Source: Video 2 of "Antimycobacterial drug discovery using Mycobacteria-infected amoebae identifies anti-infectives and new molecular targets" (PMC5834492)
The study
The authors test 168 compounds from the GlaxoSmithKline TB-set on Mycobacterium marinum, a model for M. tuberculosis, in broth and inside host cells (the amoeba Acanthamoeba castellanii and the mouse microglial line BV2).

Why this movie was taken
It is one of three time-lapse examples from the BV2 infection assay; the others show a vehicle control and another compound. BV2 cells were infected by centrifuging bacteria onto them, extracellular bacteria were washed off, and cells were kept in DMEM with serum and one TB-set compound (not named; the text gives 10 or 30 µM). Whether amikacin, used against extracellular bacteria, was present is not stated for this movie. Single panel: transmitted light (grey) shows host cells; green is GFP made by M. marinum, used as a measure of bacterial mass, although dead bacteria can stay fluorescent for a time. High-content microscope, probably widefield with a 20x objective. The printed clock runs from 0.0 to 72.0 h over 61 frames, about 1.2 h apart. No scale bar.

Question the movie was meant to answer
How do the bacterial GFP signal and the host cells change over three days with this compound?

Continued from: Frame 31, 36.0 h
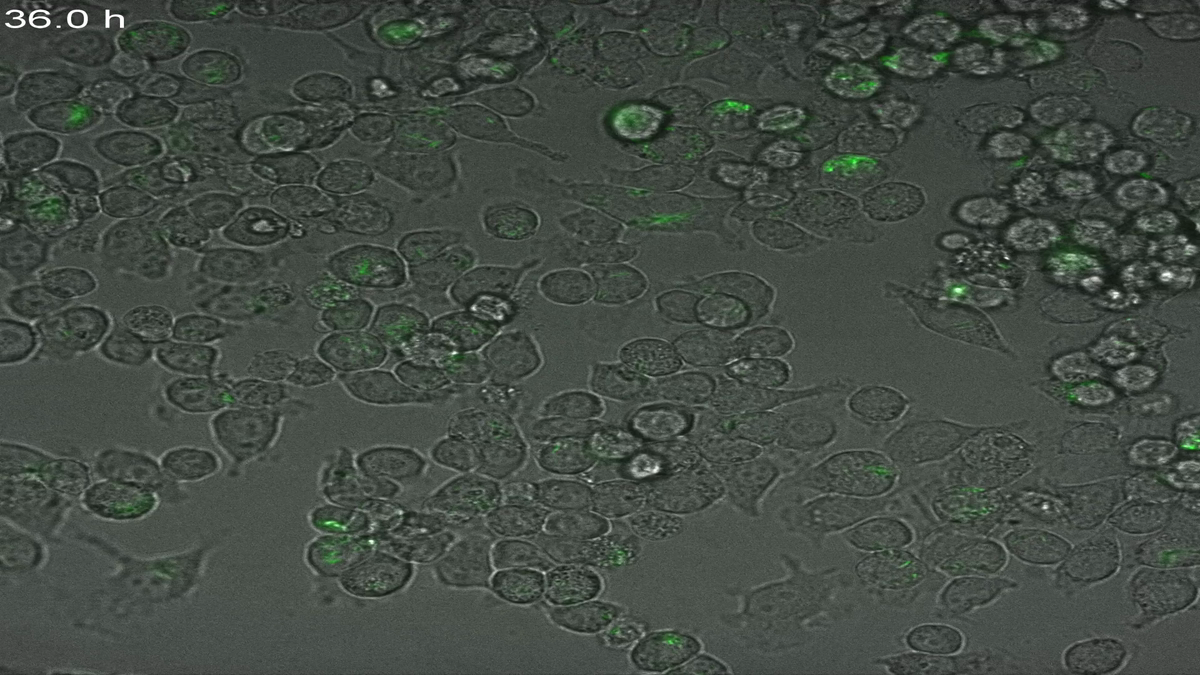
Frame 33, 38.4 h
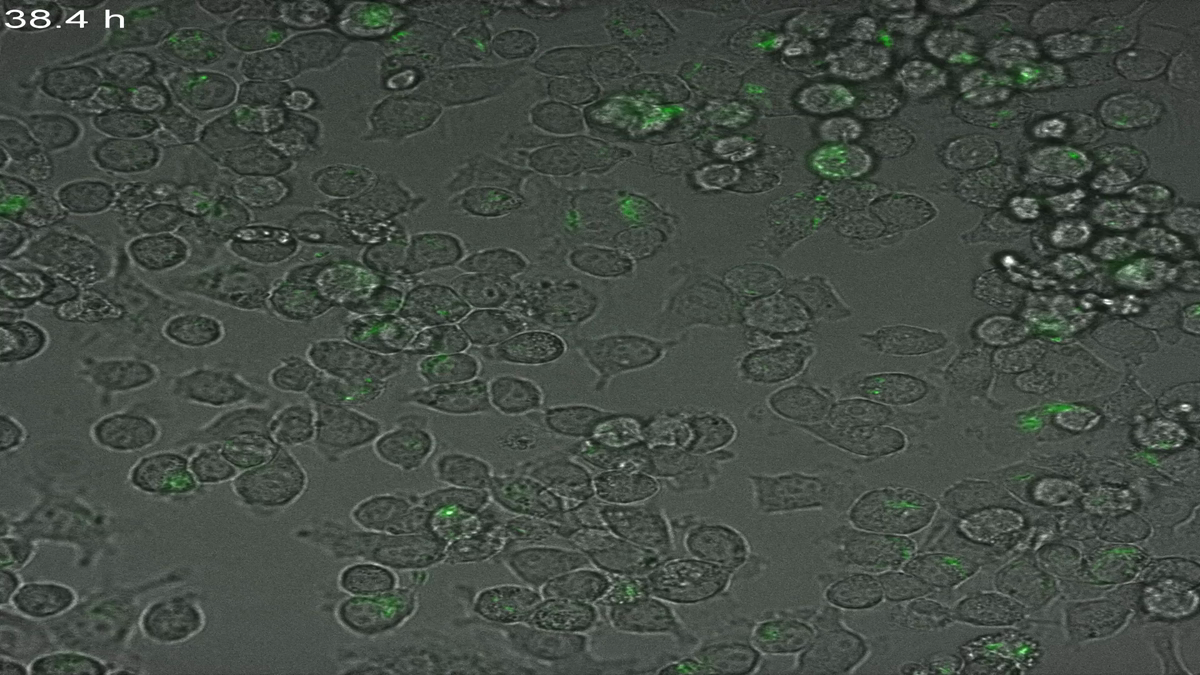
Local damage continues among infected microglia, while most of the population stays intact and mobile and total GFP shows no sustained rise. The coarsely granular cell at the mound's edge gives way to a string of refractile fragments by 37.2 h, which persists at 38.4 h and fits its disintegration. Where its adjoining compact GFP focus lay, an intact-looking host now carries bacteria along one side. That host may have taken up released bacteria, but an already infected cell moving in would look the same.

Just below the mound, bacterial strands lie across a thin, granular profile at 37.2 h, then extend past a rounded cell without a clear host outline. They may be in a very flat or lysed host, or extracellular; sudden brightening is more likely exposure or focus than growth.

A granular, GFP-bearing body also appears near the lower-right border, probably another dying host. Bacterial restriction therefore coexists with scattered host death, whether caused by infection, crowding or the compound.

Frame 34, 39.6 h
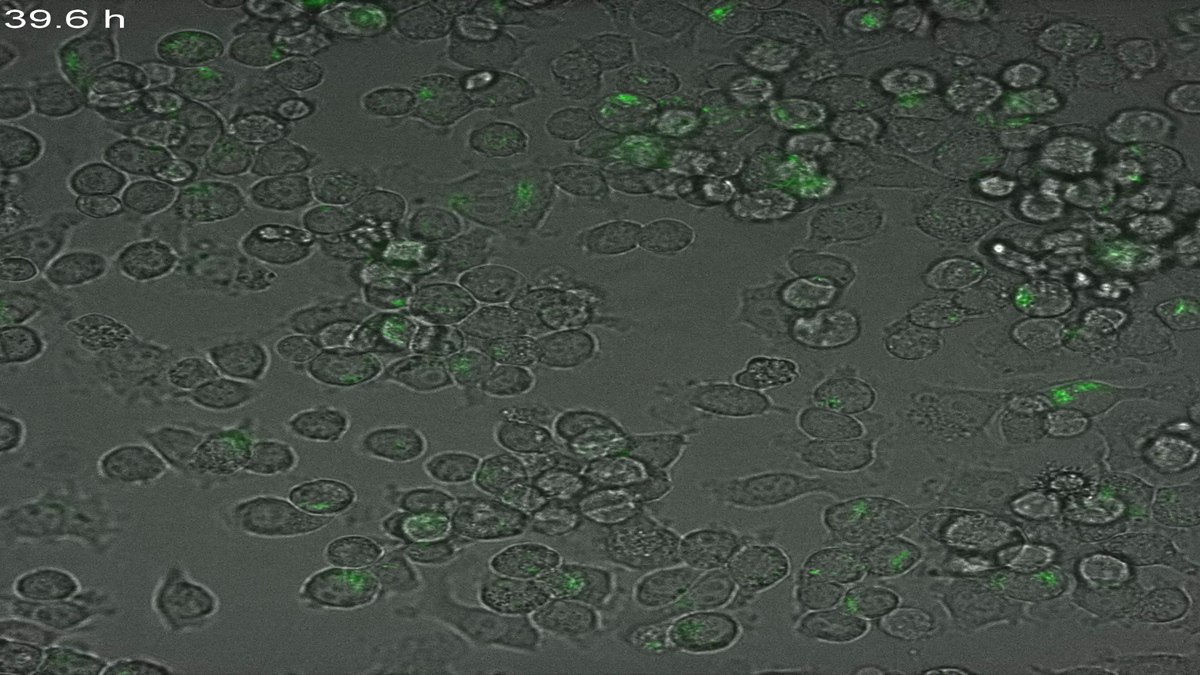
The microglia still contain most of the bacterial load, and host death continues cell by cell without spreading. The bacterial strands below the mound now run along one side of a spread, tapering microglial cell with a clear outline. My earlier doubt about a lysed host or extracellular bacteria now looks less likely; a very flat host that has since thickened or retracted would explain both views, though an infected cell crawling in remains possible.

At the mound's edge, a rounded host holds a compact GFP patch on one side, while the refractile fragments beside it persist uncleared. On the left, a microglial cell still carries refractile bodies in a vacuole, consistent with slow digestion of engulfed debris.

A grape-like, blebbed body in the middle right, probably apoptotic, shows no clear GFP, so death may not require a heavy bacterial load. The granular, GFP-bearing body near the lower-right border is gone from there; it lay at the very edge of the field, so leaving the view is as likely as detachment or uptake. A second granular body now lies among infected cells farther in. Total GFP still shows no sustained rise.

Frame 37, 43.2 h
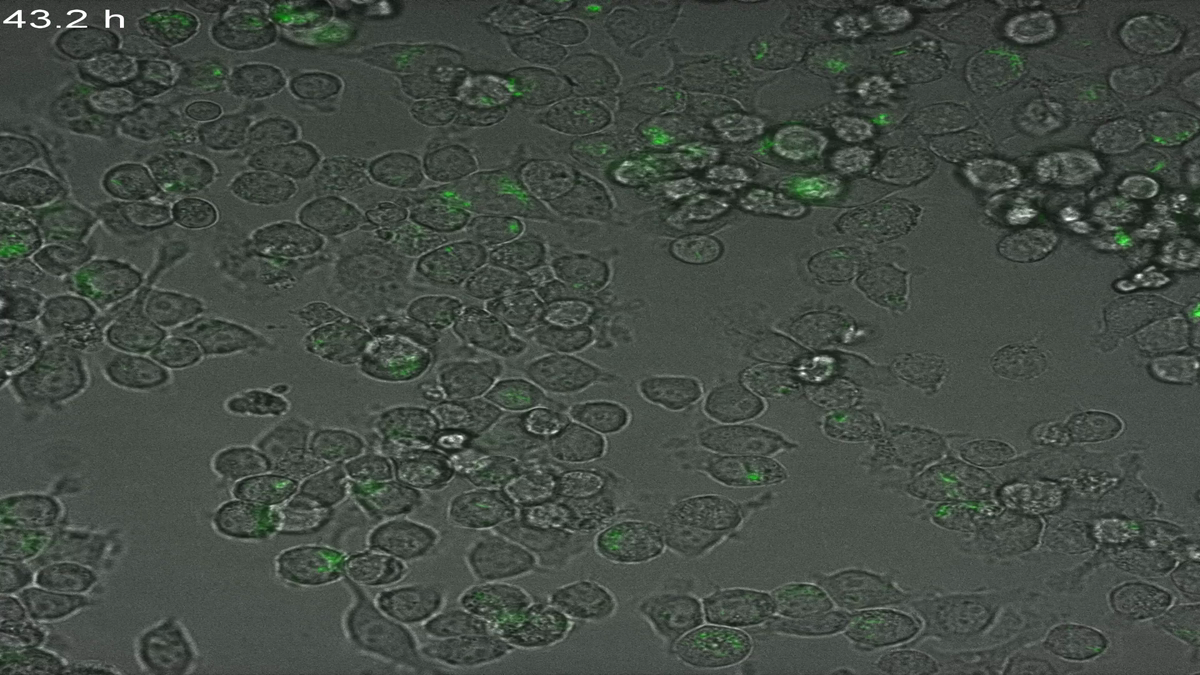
The microglia keep carrying or containing the infection, and scattered deaths continue without a spreading lesion. The right-hand mound contracts upward after 40.8 h, baring dish below it. The tapering host with the bacterial strands is no longer there, and GFP appears at the nearby field edge, so emigration could explain this local loss without killing.

Near the lower left, probably one rounded host keeps its bacteria as a one-sided patch throughout, ending at its border with a neighbour. It does not fill up, and no transfer is visible, which again fits restricted growth.

On the left, a blebbed body with no obvious GFP becomes compact and dark between 42.0 and 43.2 h, resembling late apoptosis. In the middle right, a refractile, probably dying cell appears at 42.0 h and is ringed by flat cells at 43.2 h, perhaps early corpse clearance, though engulfment is not seen. The mound's refractile debris persists, so clearance there is slow or incomplete.

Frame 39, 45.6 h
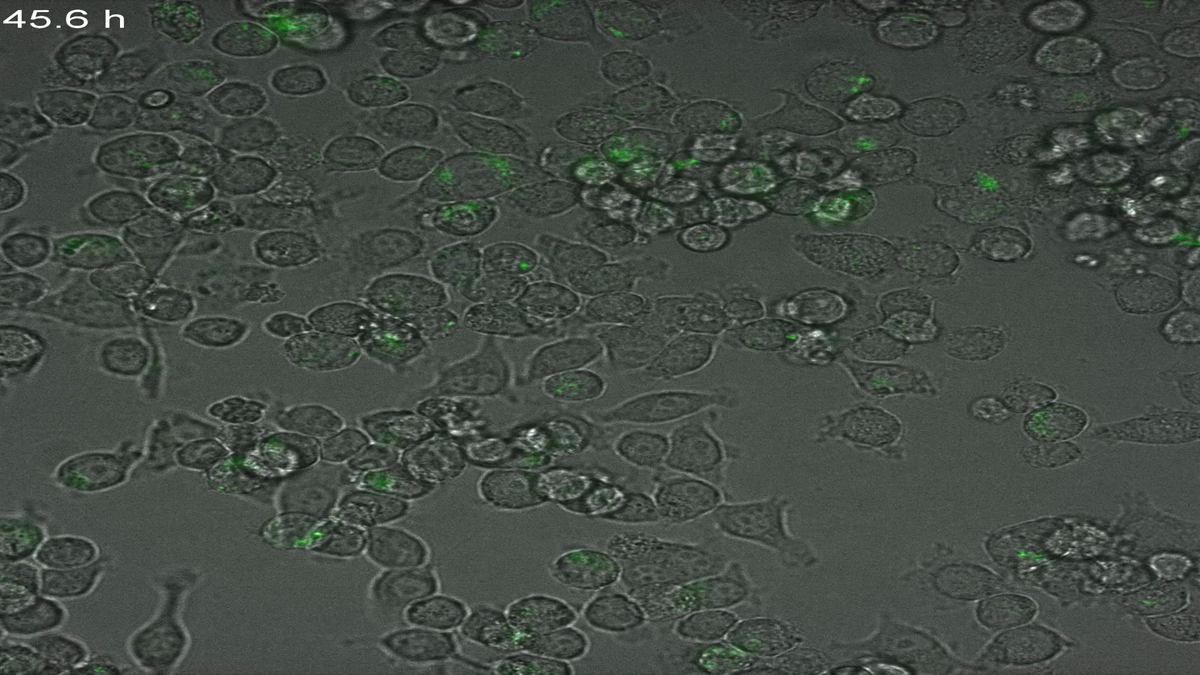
Damage and debris around infected hosts continue cell by cell, while bacterial load in the surviving microglia stays restricted. In the left-centre, a rounded host that held a one-sided GFP patch against a smooth outline through 44.4 h is coarsely granular by 45.6 h, with refractile particles around a still-compact bacterial focus. The host may be blebbing or breaking down, or debris may be lying on or being taken up by a living cell; one frame cannot decide, and retained GFP shows neither bacterial survival nor killing.

Corpse clearance looks slow. The refractile body in the middle right becomes more granular but remains, so its ring of flat cells at 43.2 h did not lead to prompt removal. A grape-like apoptotic body on the left, probably the earlier one, also persists, now against living neighbours.

The right-hand mound draws farther toward the edge, and a flat cell with a compact GFP focus at its margin lies on the dish it vacates. The lower-left host's patch still sits at the shared border without filling the cell, and total GFP shows no clear rise.

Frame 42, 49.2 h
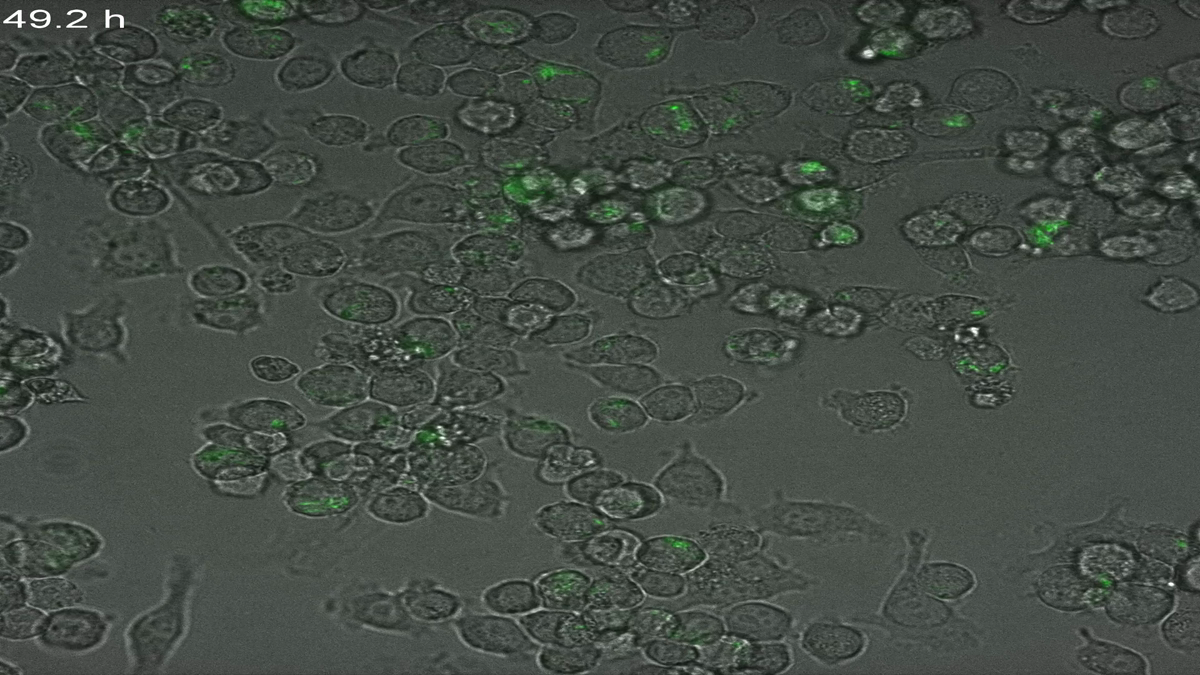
Most infected microglia outlast the damage around them and hold steady bacterial loads, while individual cells still seem to die. The left-centre host has a smooth outline again at 46.8 and 48.0 h, with its GFP and refractile granules both inside it. By 49.2 h a patch of refractile debris lies beside an intact-looking cell that holds the GFP. The host therefore probably survived and was carrying, clearing or shedding debris; replacement by a neighbour that took up its bacteria is less likely but not excluded.

In the middle right, a GFP-bearing cell joins a small group at 46.8 h. By 48.0 h a granular, GFP-bearing profile with bright inclusions lies there, and by 49.2 h a compact refractile body, so one cell probably died. The neighbouring host keeps its rods inside a rounded outline, and the smooth cell on its far side may also be dying, because a shrunken, granular body now sits there.

At the right-hand mound's lower edge, bacterial strands appear at 46.8 h, brighten, then gather into a clump between cells by 49.2 h. Arrival or reorientation of an infected cell or cord-like bundle is likelier than growth this fast. Elsewhere loads hold, as in the rounded host at the central pile's right end, so restriction still fits, without proving killing.

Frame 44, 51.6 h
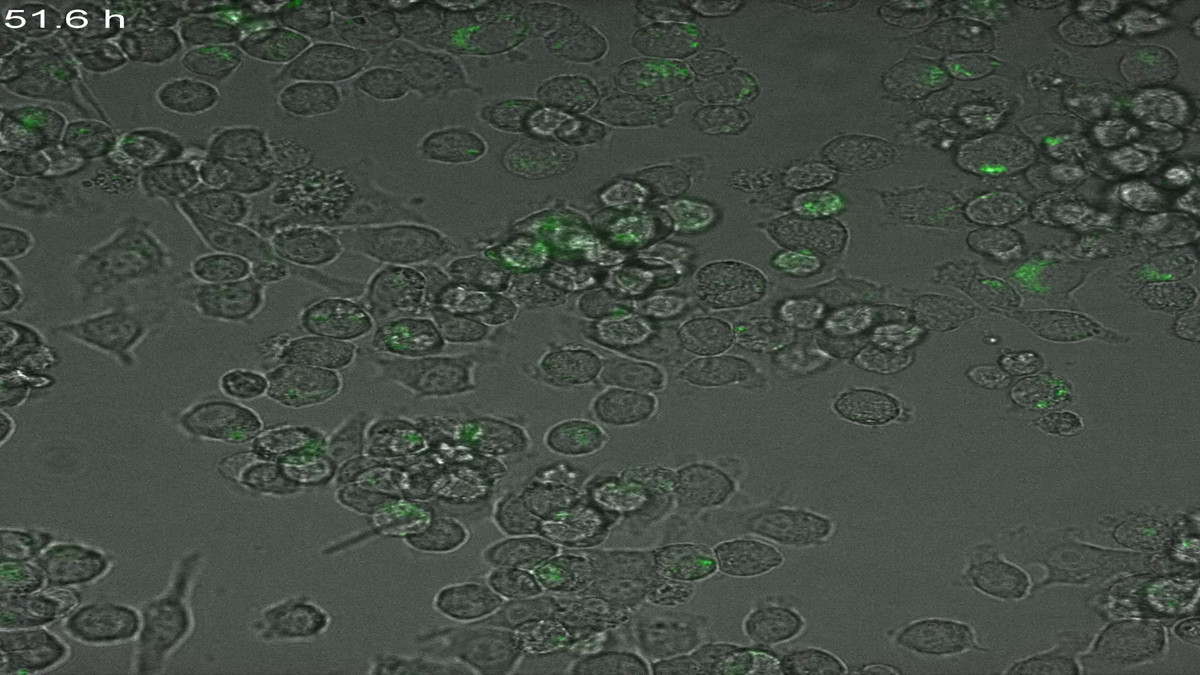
Bacteria near dying cells and debris are still mostly found in living microglia, and their total GFP shows no sustained rise. Below the right-hand mound, the dense bundle I placed between cells at 49.2 h curves along one side of a rounded microglial cell at 50.4 h, then fans out across a spread one at 51.6 h. Host spreading explains this better than growth or a free cord, so that bundle was probably intracellular or firmly attached.

In the middle-right group, the rounded host keeps its scattered rods beside shrunken neighbours. The refractile body above it stays compact and granular, better read as a shrunken cell, probably dying, than complete disintegration. Dying neighbours therefore need not bring down an infected host within hours.

The left-centre host wears a cap of refractile granules at 50.4 h and is nearly free of outside debris by 51.6 h, with its GFP inside a clear outline. Living infected microglia can thus clear or lose debris within a few hours, although refractile material persists in the crowded cluster below it. At the upper left, a large, coarsely blebbed cell with no obvious GFP appears by 51.6 h and is probably apoptotic, again separating death from heavy load.

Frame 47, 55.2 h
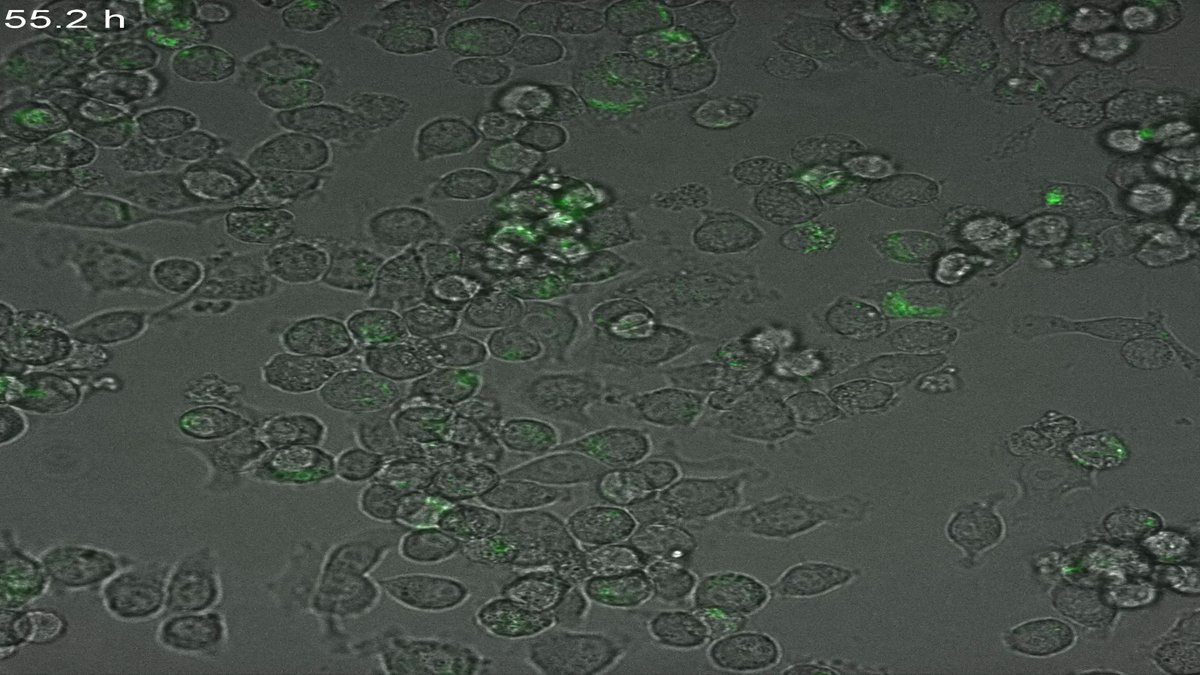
The microglia keep most bacteria as discrete, one-sided cargo, and damage stays confined to single cells. Below the right-hand mound, the spread host seen at 51.6 h keeps its bundle, which changes from a fan to a crescent along one margin by 55.2 h. This supports an intracellular or firmly attached load that shifts with the host, without filling it, and total GFP still shows no sustained rise. In the left-centre, the host that had been surrounded by refractile debris shows a clean outline at 52.8 h with its bacteria still inside.

In the middle-right group, the infected host is rounded with a definite outline at 52.8 h, then coarser and speckled at 54.0 h. At 55.2 h it lies against two shrunken, granular cells, still a single rounded body with GFP along its margin. It may be starting to break down, but it does not fragment, so its fate is unresolved.

The left-centre cluster loosens into a broad group, and its refractile debris is no longer evident by 55.2 h. Uptake or dispersal could explain that, so clearance may not have stalled there. The mound contracts toward the edge again.

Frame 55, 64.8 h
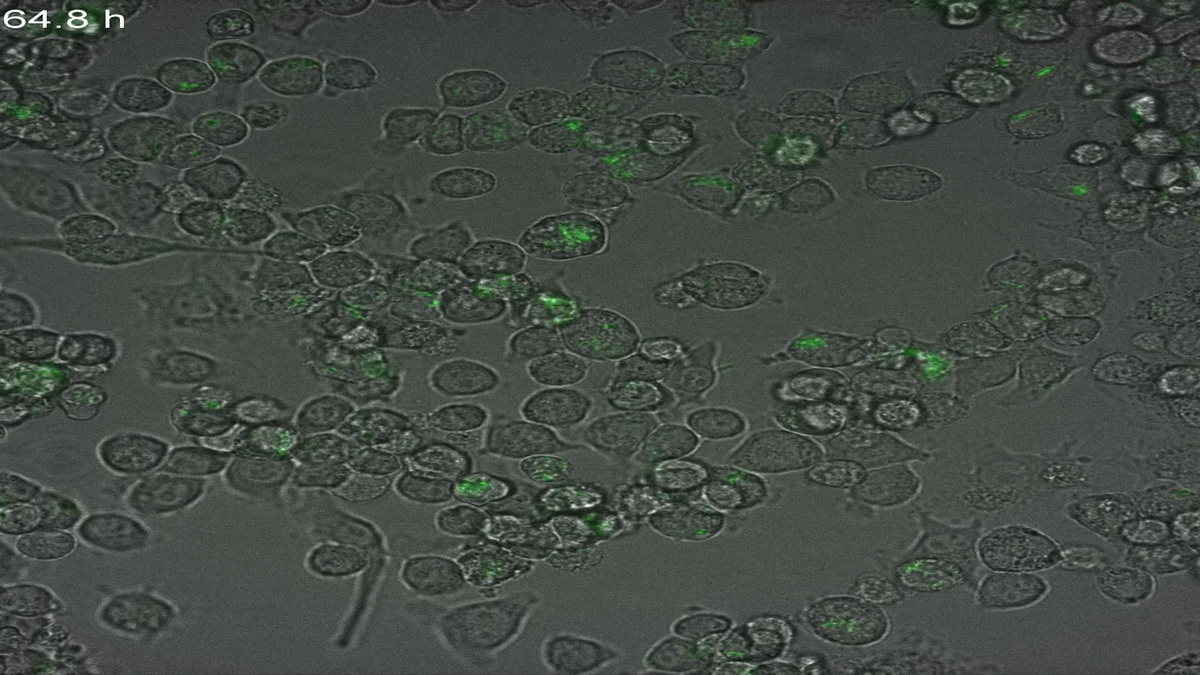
The microglia disperse one of their most heavily infected aggregates, separating hosts that still hold substantial bacterial loads. The bright central pile stays compact through 56.4 h, then opens by 58.8 h into rounded cells with GFP along one side and broad, flat cells crossed by branching bacterial strands. The pile's intense GFP was therefore largely several living hosts stacked together rather than one expanding colony or only debris.

One spread host carrying such strands at 61.2 h is replaced at 62.4 h by a coarsely ruffled or blebbing body around a compact bundle, and at 63.6 h by a smooth, rounded cell with a dense, radiating bundle that persists at 64.8 h. This is probably one host retracting and rounding up, so coarse granularity can be brief and need not mean death. Host shape alone could compact the load, but slow growth inside a few cells cannot be excluded, although total GFP shows no clear rise.

On the right, the bundle in the formerly spread host ends as a compact clump beside a cell group, its host outline no longer clear; host retraction, overlap or lysis could explain this. Granular, possibly dying cells remain scattered among mostly intact microglia.

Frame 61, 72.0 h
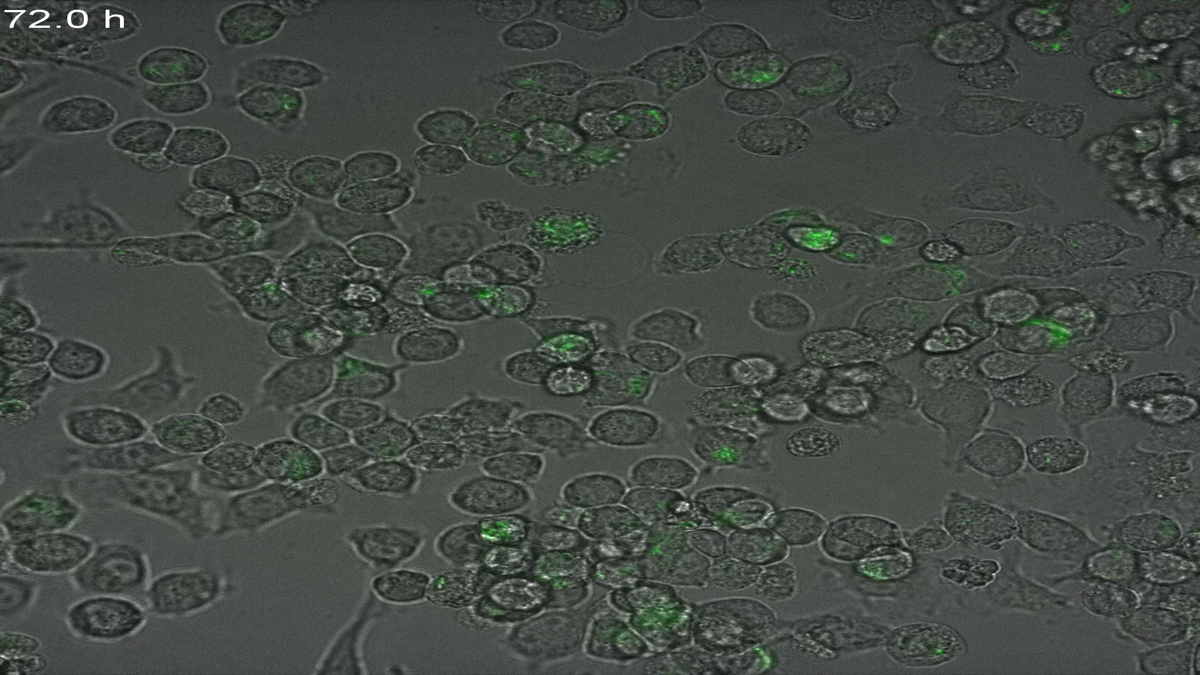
The infected microglia reach 72 h with their bacteria still restricted, but heavy loads no longer look safely contained. Beside the central pile, the host with the radiating bundle is smooth at 66.0 h and coarse and GFP-speckled by 67.2 h. Unlike its brief ruffled phase at 62.4 h, this lasts to the end, so it probably died, scattering its bacteria within the remnant. Farther right, a rounded infected cell shrinks into a compact, intensely GFP-bearing body by 68.4 h; compaction explains this brightening better than growth. By 72.0 h it is pressed among living neighbours, perhaps being engulfed, which would pass bacteria on.

The right-hand bundle lies across a smooth-outlined cell from 67.2 h, so overlap or retraction, not lysis, probably hid its host at 64.8 h. Nearby, a migrating host keeps one compact GFP focus without enlargement.

Over three days, most microglia stay intact and mobile, deaths remain scattered, and total GFP ends about 40% below its start. In the vehicle-control movie GFP rises about fourfold and most hosts break down and stop moving by about 48 h. The contrast fits a compound that restricts the infection and spares its hosts, although the control field began with more GFP. Host traffic contributes to the decline and GFP persists, so stasis and killing stay unresolved.

